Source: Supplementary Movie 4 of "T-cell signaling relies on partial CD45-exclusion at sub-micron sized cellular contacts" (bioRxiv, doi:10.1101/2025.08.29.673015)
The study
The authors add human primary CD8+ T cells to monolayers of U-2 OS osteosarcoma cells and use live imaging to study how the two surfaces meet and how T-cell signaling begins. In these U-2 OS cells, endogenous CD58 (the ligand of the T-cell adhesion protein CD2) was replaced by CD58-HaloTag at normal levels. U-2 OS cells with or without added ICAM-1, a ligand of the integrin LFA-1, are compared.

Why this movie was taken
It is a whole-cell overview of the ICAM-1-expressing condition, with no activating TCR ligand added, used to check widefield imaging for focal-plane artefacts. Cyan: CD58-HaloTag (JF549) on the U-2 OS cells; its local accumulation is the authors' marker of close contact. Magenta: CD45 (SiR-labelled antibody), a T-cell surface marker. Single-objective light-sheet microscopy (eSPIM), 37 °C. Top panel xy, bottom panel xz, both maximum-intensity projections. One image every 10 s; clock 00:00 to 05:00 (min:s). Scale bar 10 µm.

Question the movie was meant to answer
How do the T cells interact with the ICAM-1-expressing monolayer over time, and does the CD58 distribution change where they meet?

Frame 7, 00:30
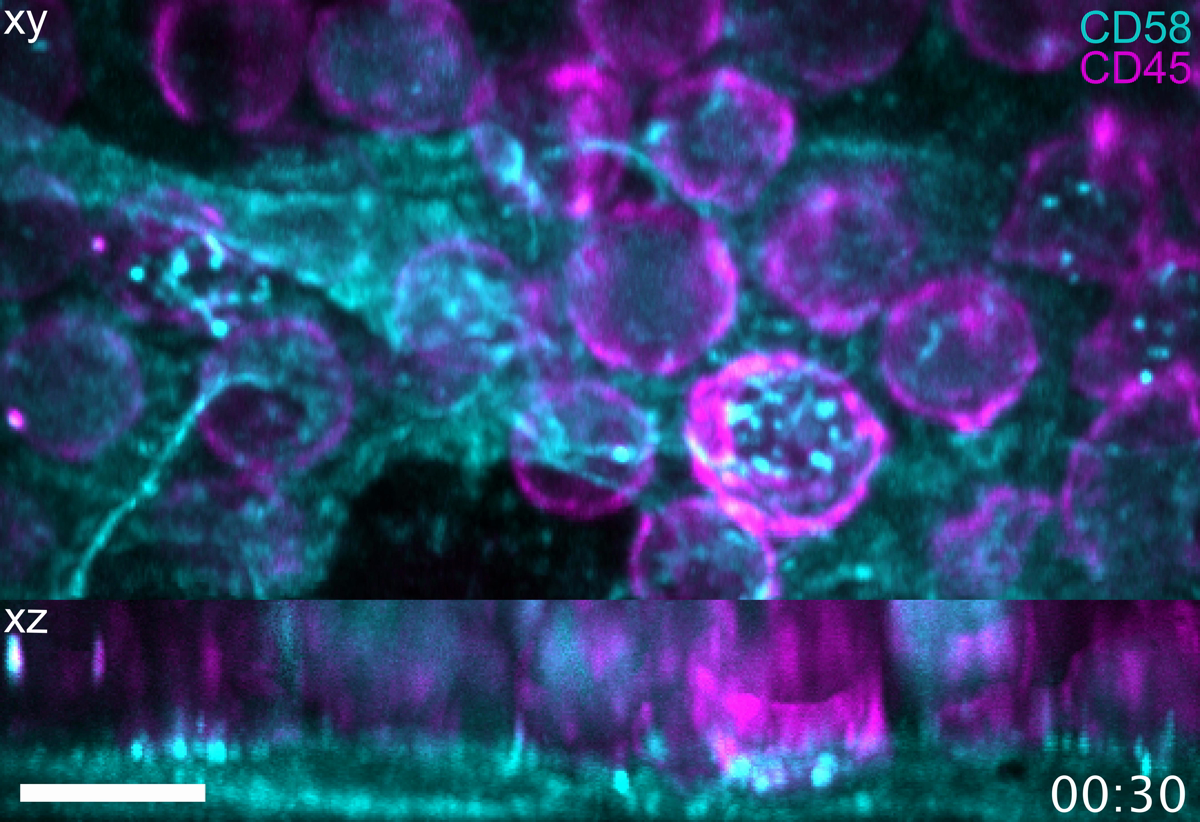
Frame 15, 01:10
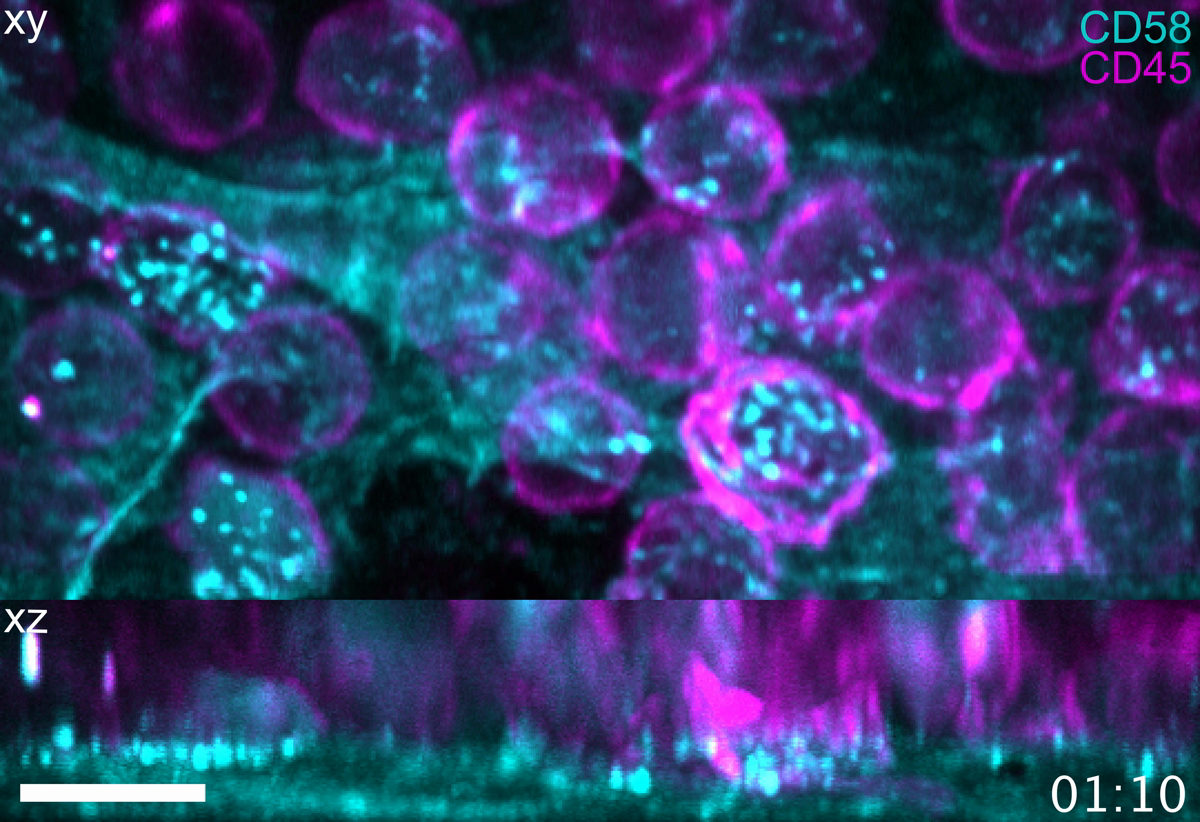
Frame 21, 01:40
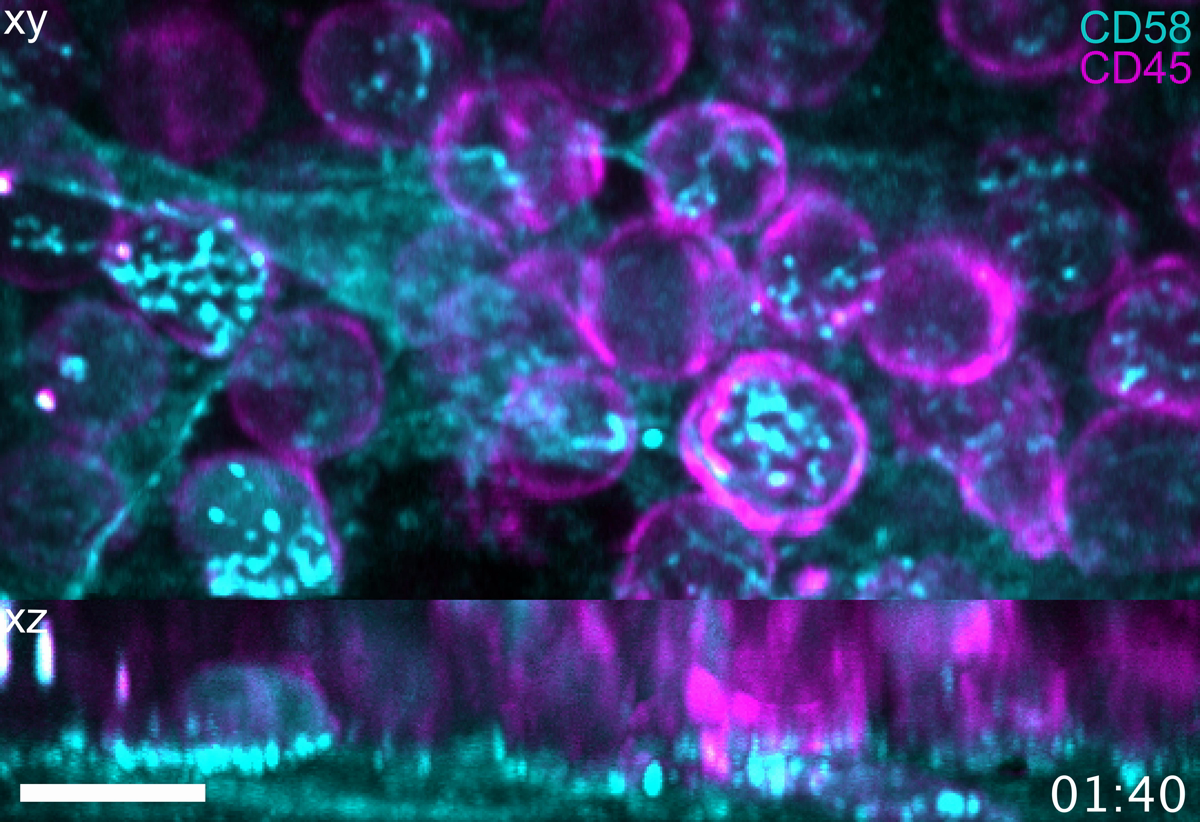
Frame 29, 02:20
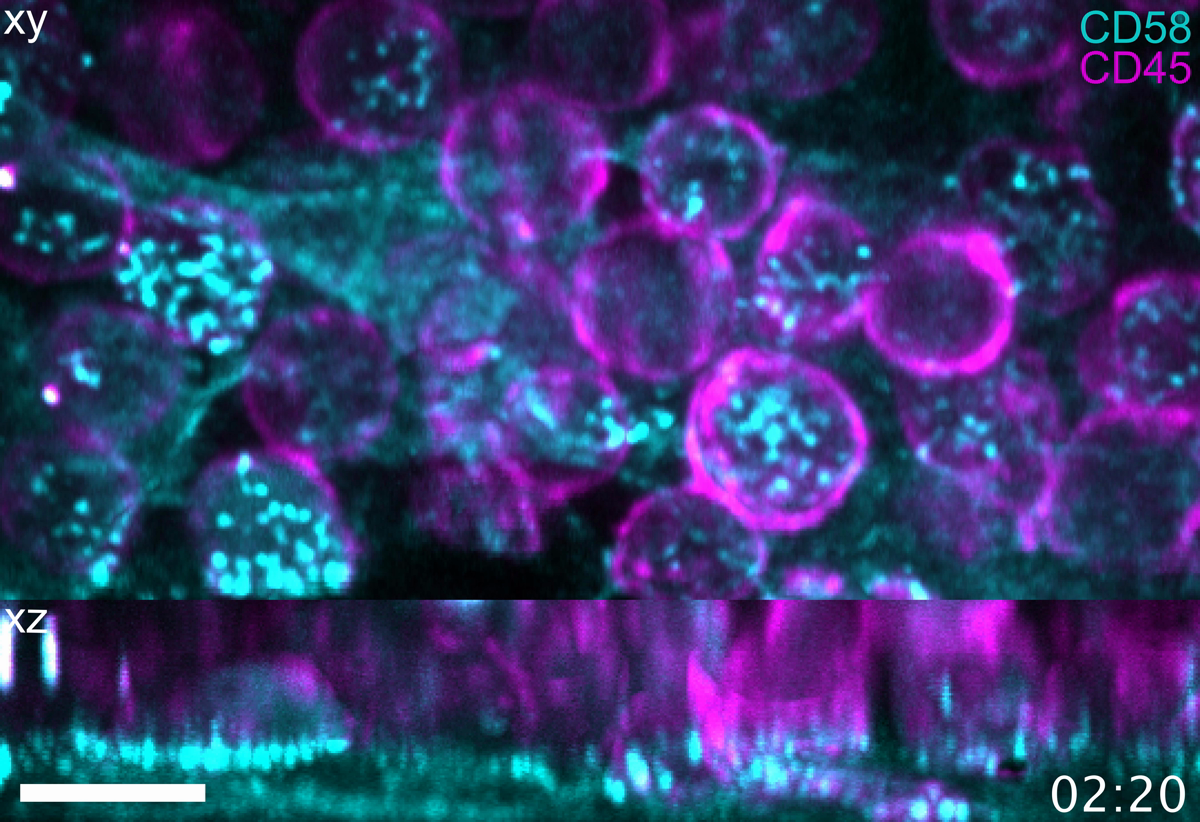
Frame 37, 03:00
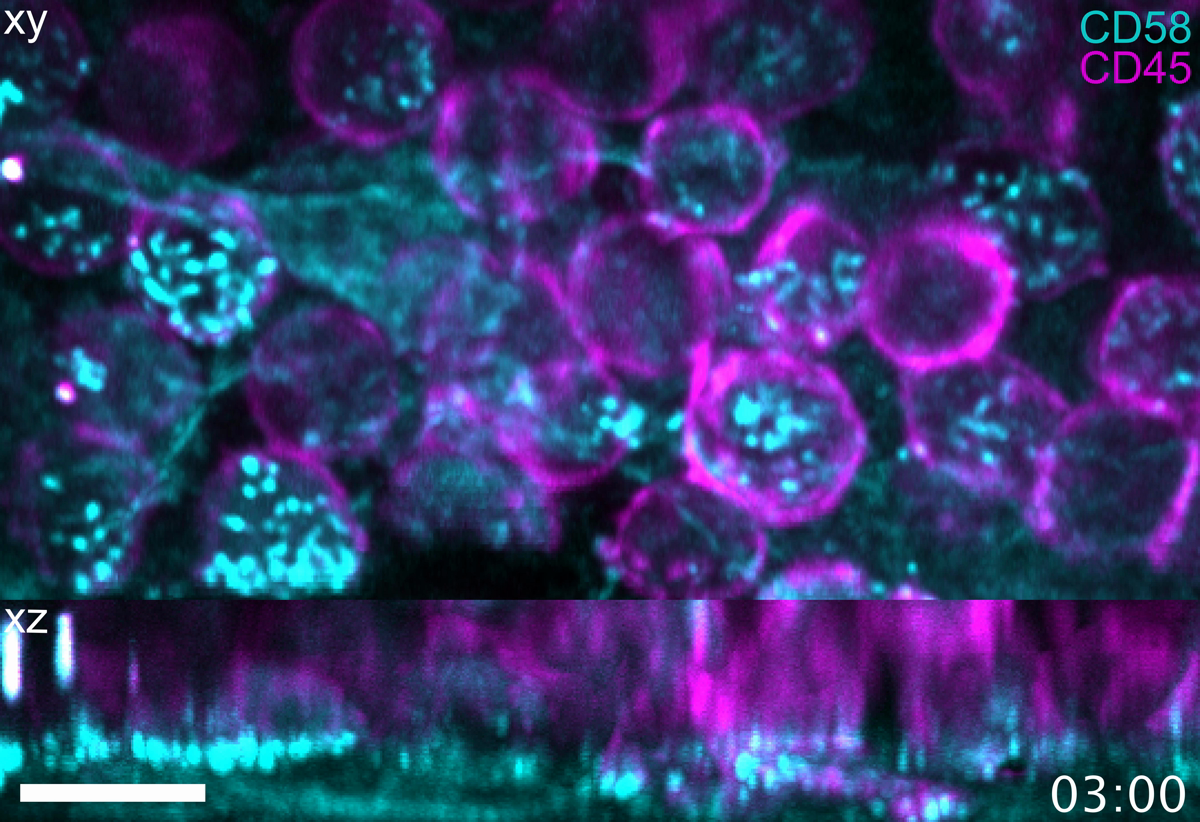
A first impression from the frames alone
CD58 beads bud into a chain on the U-2 OS margin, partly outside the T-cell outlines. Frames: one very bright CD58 spot appears at about 00:20 at the side of the straddling T cell. It becomes a doublet by 00:50, and by 01:30-01:40 one bead lies in the space between the two CD45 outlines. A row of about three beads follows at 02:00, then a compact cluster that opens into a small ring-like group by 04:50-05:00. The notes track puncta inside footprints and do not explain this chain. Inference: a thin, CD45-poor T-cell protrusion may travel along the free U-2 OS edge and trap CD58 step by step. Alternatives are U-2 OS membrane beading along a fibre, or released CD58-rich vesicles. An edge rich in curved membrane may be a preferred contact site.

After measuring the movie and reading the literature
Adhesion spots creep beyond a T cell's outline
At one site beside a gap in the target-cell layer, bright adhesion spots appear under a T cell and the leading one creeps about 2.5 micrometres beyond the cell's visible outline, probably carried by a thin T-cell extension that the usual surface stain barely shows, although the movie cannot prove what carries it.

The tests that would settle this finding (unprojected slices, a neutral T-cell membrane dye, CD2 block, target cells without T cells) are not available, and the one CD45 test at the key moment was negative.

T cells on a layer of CD58-labelled target cells produce bright CD58 spots where the membranes come close. The first reader noticed a chain of spots leaving one T cell's CD45 outline near a gap in the layer. The chain is real: one event, at one site. A spot under the small straddling T cell becomes a doublet at 00:50, then a row and a cluster. The leading bead goes from 0.6 µm inside the outline to 2.5 µm outside by 03:00, ending close to the neighbouring cell. Drift is too small to explain it. Frames are duplicated in pairs, and the beads saturate the display. They lie on target-cell membrane near its margin; that they follow the free edge is not shown.

What carries them? When the bead first stands alone, its CD45 signal equals empty gap. From about 02:00 a faint CD45 patch with a sharp lower border surrounds the chain. However, much of its contrast comes from darkening of the band below, not from a new signal, so this evidence is modest. Movie 3, without ICAM-1, gives one related event: a CD58 cluster that seems to lie outside a T cell fills a dim protrusion visible at raised gain. Yet isolated spots there are nearly CD45-free, and the cell had just covered that region, so retreat is possible. I recognised no case in the few frames inspected of Movies 2, 7 and 8, so 1 of 4 other movies has a related event.

A CD45-dim T-cell extension making ordinary close contacts remains the best reading, at about 60%. Another cell's extension and target-cell beading or vesicles are each about 15%; CD58-bright structures do occur away from T-cell outlines. CD2 engagement, step-by-step trapping and an edge preference are untested.

The paper shows both events, Fig. S4o for this field and S4n for Movie 3, as evidence that spots are not focal artefacts. It describes later inward movement, not outward chains. The nearest paper (PMC10036606) already establishes small CD2-stabilised, CD45-poor microvillar contacts; microvillus tips lack CD45 beforehand, and T cells probe with protrusions. What is left is one described case of familiar biology, and a practical caution that a CD45 outline may miss some contacts.

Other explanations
1. The neighbouring CD45-bright cell, or the cell above, owns the extension: about 0.15. For: the lead bead ends at the neighbour's edge; the faint patch reaches up toward the upper cell. Against: the first beads form under the straddling cell.
2. U-2 OS membrane beading, CD58-rich vesicles or released material: about 0.15. For: no detectable CD45 on the lead bead at frames 19-21; bright CD58 structures do occur away from T-cell outlines, for example near (866,574) at frames 1-7 of this movie, which is the kind of case the first reader named as refuting, though that one is linear and static-looking and a T cell later appears near it. Against: the chain starts under a T cell and is continuous with spots there.
3. Trogocytosis, or contacts left behind on a tether as the T cell recedes: about 0.07. For: the outline recedes 0.8 µm and Movie 3 is compatible. Against: the bead also moves outward by more than 2 µm. No direct test.
4. Artefact (drift, frame duplication, saturation, projection): about 0.03. Drift and duplication excluded as causes; saturation affects size only.

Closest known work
NEAREST, PMC10036606 (passages opened): T-cell microvilli make small CD2-stabilised, CD45-excluding contacts on model bilayers. Same: contact type and CD45 loss. Different: planar bilayer; the read passages do not describe contacts moving outward beyond the CD45 outline.
PMC8222282 (passages opened): CD45 is pre-excluded from microvillus tips before contact. Same: gives a reason for CD45-poor leading membrane. Different: super-resolution of microvilli, no CD58, no micron-scale extension.
PMC4657048 (passages opened): review of leading lamellipodia and invadosome-like protrusions on endothelium. Same: probing protrusions on a cell layer. Different: vertical, LFA-1-rich, no CD58/CD45 imaging.
PMC4448150, PMC12265740 (abstracts only): protrusion-led first contact, other markers. PMC11969063 (abstract only): review of close contacts.
Left as new: only the description of one outward-moving CD58 chain beyond a CD45 outline on a live target cell.

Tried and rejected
1. Counting CD58 spots outside a global CD45 mask: main 35%, Movie 3 22%, Movie 8 20%, Movie 7 19%; with brighter spots and a lower threshold, 160 of 1364 in main and 228 of 535 in Movie 3. These counts do not make this site special. They are unreliable because T cells differ widely in CD45 brightness and many hits are background texture or image margin, so they support neither side.
2. Using xz to place bead and membrane in one plane: it projects over all y; only rough height is readable.
3. Drift and bleed-through as causes: unlikely.
4. Edge or curvature preference: too few sites.
5. Bead size compared with ordinary puncta: display-saturated, so not measured.

